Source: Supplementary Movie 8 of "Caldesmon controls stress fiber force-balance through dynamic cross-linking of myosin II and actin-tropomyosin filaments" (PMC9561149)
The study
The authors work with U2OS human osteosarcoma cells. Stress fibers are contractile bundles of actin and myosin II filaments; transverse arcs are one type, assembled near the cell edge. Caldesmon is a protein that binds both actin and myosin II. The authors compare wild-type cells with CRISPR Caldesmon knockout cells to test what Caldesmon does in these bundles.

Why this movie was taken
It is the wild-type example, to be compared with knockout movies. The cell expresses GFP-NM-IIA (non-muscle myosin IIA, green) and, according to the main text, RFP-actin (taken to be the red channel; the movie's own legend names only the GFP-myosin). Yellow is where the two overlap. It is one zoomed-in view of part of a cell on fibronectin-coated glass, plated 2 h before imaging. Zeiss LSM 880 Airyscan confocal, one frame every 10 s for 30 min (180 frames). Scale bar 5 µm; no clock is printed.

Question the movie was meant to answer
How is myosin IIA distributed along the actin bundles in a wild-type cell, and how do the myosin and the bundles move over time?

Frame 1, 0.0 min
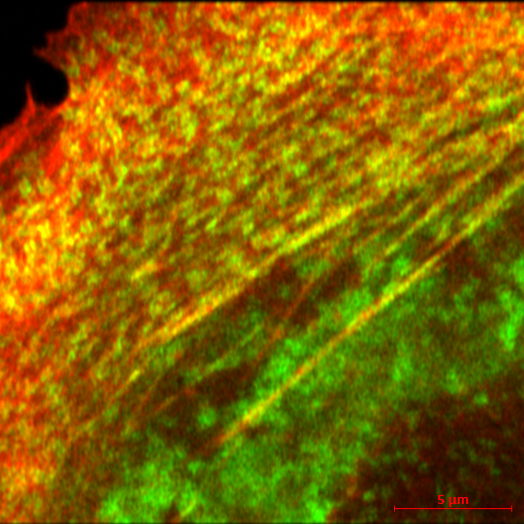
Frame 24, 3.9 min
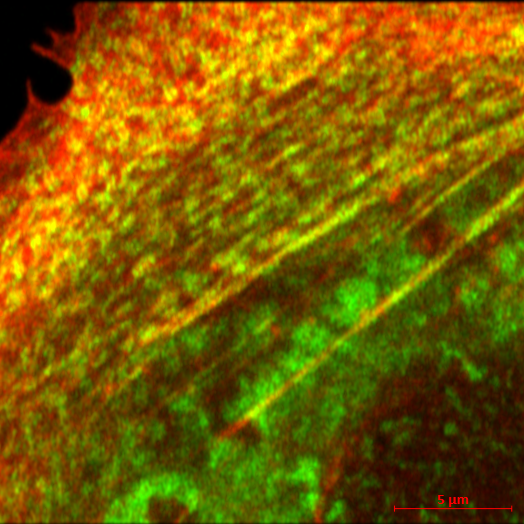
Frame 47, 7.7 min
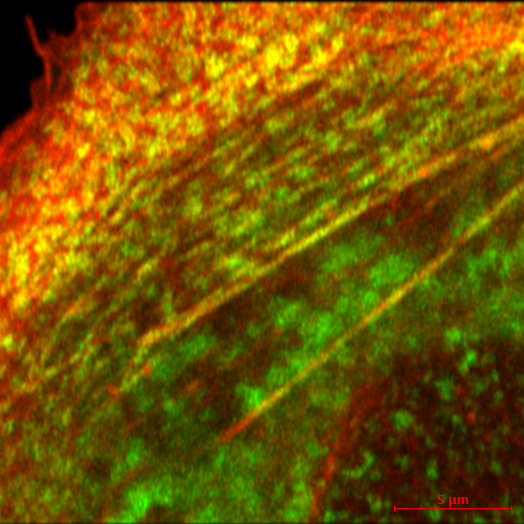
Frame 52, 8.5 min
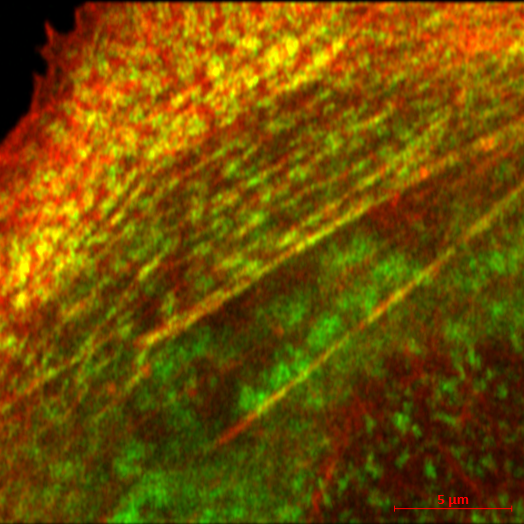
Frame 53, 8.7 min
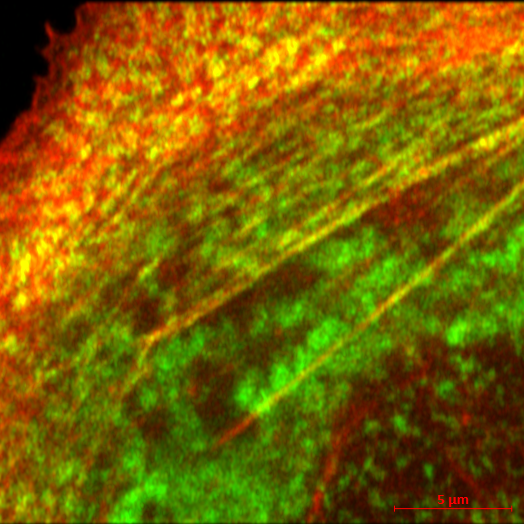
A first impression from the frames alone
One fibre switches from stretching to shortening along its length against a fixed end. Seen: distant myosin IIA bands slide about 0.5 µm away from the fixed end by about 6 min, then back by about 1.3 µm until about 22 min. Bands near the end hardly move and the fibre barely shifts sideways. Established: sarcomere-like units in a stress fibre can lengthen or shorten unequally under a nearly constant load. Inference: the balance between local contraction and pull from the unseen far end reversed, so a fibre that looks static from the side is remodelling along its axis. Sideways tracking alone would miss this in a wild-type versus knockout comparison.

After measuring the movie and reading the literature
Myosin in one fibre slides out, then back
In one normal cell, myosin bands along one of two inner stress fibres measured slid about 0.4 to 0.9 micrometres away from the fibre's stationary end in 5 to 9 minutes and then slid back by about 0.6 to 1.6 micrometres, while the fibre moved sideways by only about 0.3 micrometres.

A stress fibre is a chain of small contractile units and can change length without moving sideways. In this wild-type cell, 1 of 2 long inner fibres measured shows myosin doing what such a change would look like, once in 30 minutes. Three other movies could not test it. The tests that would settle the cause (laser cutting, force, an adhesion marker, the far end) are not in the data, and the one available, whether actin moves back with the myosin, was inconclusive.

What is seen: in kymographs, myosin bands run as unbroken lines that bend away from the visible end and then back. Points 9-14 µm from that end move out by 0.4-0.9 µm, turn at 5-9 minutes and return by 0.6-1.6 µm, mostly by 22 minutes; nearer the end, motion is no faster than the static null. The fibre's end holds to about 0.1 µm, bending accounts for under 0.01 µm, and the tracker recovers a known warp.

What goes against a simple story: the neighbouring fibre slides out, stalls during the same 9-16 minutes and resumes without reversing. Some arc patches and flanking cytoplasm move back in the same direction, so part of the return is regional. Up to 0.1-0.3 µm of the outward phase may be shared motion or bias. Displacement is not perfectly graded along the fibre. The early stretch is limited to the middle; the far segment does not stretch before it shortens.

Interpretation: actin texture follows myosin outward but is undecided on return, because stationary red spots dominate. I favour a bundle that lengthens and then shortens as regional pull from the off-screen side changes, but that cause is inferred. Myosin sliding over slower actin remains possible. The nucleus advances over 3 µm, yet its shadow reaches the fibre line after the reversal begins.

The paper does not report this. Supplementary Fig 11b, apparently the same cell, analyses peripheral arcs, where bands stay nearly straight, and the authors' reply describes only small lateral fluctuations in wild type. Their statement is about inward-flowing arcs. One inner fibre cannot overturn it; it suggests only that comparisons with knockout should match fibre type.

The nearest work I opened, PMC5477492, shows reversing myosin flow along stress fibres when RhoA is switched by light. What remains new is one reversal without a stimulus that passes its starting point. The Lele-group studies may already contain such cases, and I could not open them. I rate it real, modest, and a new case of a known kind.

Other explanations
1) Myosin slides back along actin that stays put, in a wild-type cell. For: raw red in the return phase fits best as static and red velocities are below green. Against: flank-subtracted red fits 0.75 of the flow; stationary red puncta bias the raw fit; actin follows in the outward phase. About 0.2. Not separable here.
2) Regional motion of that part of the cell carries the fibre. For: arc patches at upper right and some flank positions move the same way. Against: fixed fibre end, motion graded along the fibre, non-reversing neighbour. As a full cause about 0.1; as a contributor likely, and compatible with the best reading.
3) The nucleus pushes the fibre. For: it moves about 3.3-3.8 µm toward the fibres (low correlation) and the far part of the fibre shifts about 0.25 µm the same way between frames 61 and 96. Against: reversal starts at 5-6 min, before the nuclear shadow reaches the fibre line at about 12-18 min. About 0.06 as full cause.
4) Stage drift or focus. Excluded as the main cause by the fixed end and graded motion. About 0.02.
5) Bands appearing and disappearing in place. Excluded by continuous tracks. About 0.02.
Bleaching or nuclear overlap dims the fibre late (far red 75 to 39) but cannot move bands.

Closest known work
Nearest opened: PMC5477492 (Oakes 2017, passages). Same: kymographs of myosin along single stress fibres, flow that reverses, discrete sites of stretch, elastic-like recovery. Differs: reversal follows switching local RhoA on and off by light. Left as new: one reversal with no applied stimulus, in a wild-type U2OS inner fibre, ending beyond the start position at far points (about -0.4 to -1.0 µm).
PMC11347286 (opened, passages): review of myosin and actin flow along stress fibres, faster after alpha-actinin loss; no spontaneous reversal in the passages read.
PMC9561149 Supp Fig 11 (opened): the source, apparently the same cell, other bundles.
PMC3749209 (not opened, abstract): spontaneous local strain, with thinning and elongation, in stress fibres.
PMC10227020 (not opened, abstract): simulation of remodelling under tension.
Lele-group work on stress-fibre fluctuations, named by the reviewer, may already report spontaneous lengthening and shortening; two searches did not find it, so novelty is kept low.

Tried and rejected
Red-channel tracking as an independent readout: noisy and dominated by stationary puncta, inconclusive for the return phase. Fixed-position patch tracking of cytoplasm, nucleus and arcs: correlation 0.46-0.79 away from the fibre and edge, used for large displacements and reported where it goes against a fibre-only motion. Flank kymograph: correlation 0.62-0.80, partly the same signs, not a clean null. First line for the neighbour fibre missed it, redrawn. Movie 10 kymograph: tracking failed, discarded. Track at 16.5 µm near the frame edge had minimum correlation 0.05, not relied on.

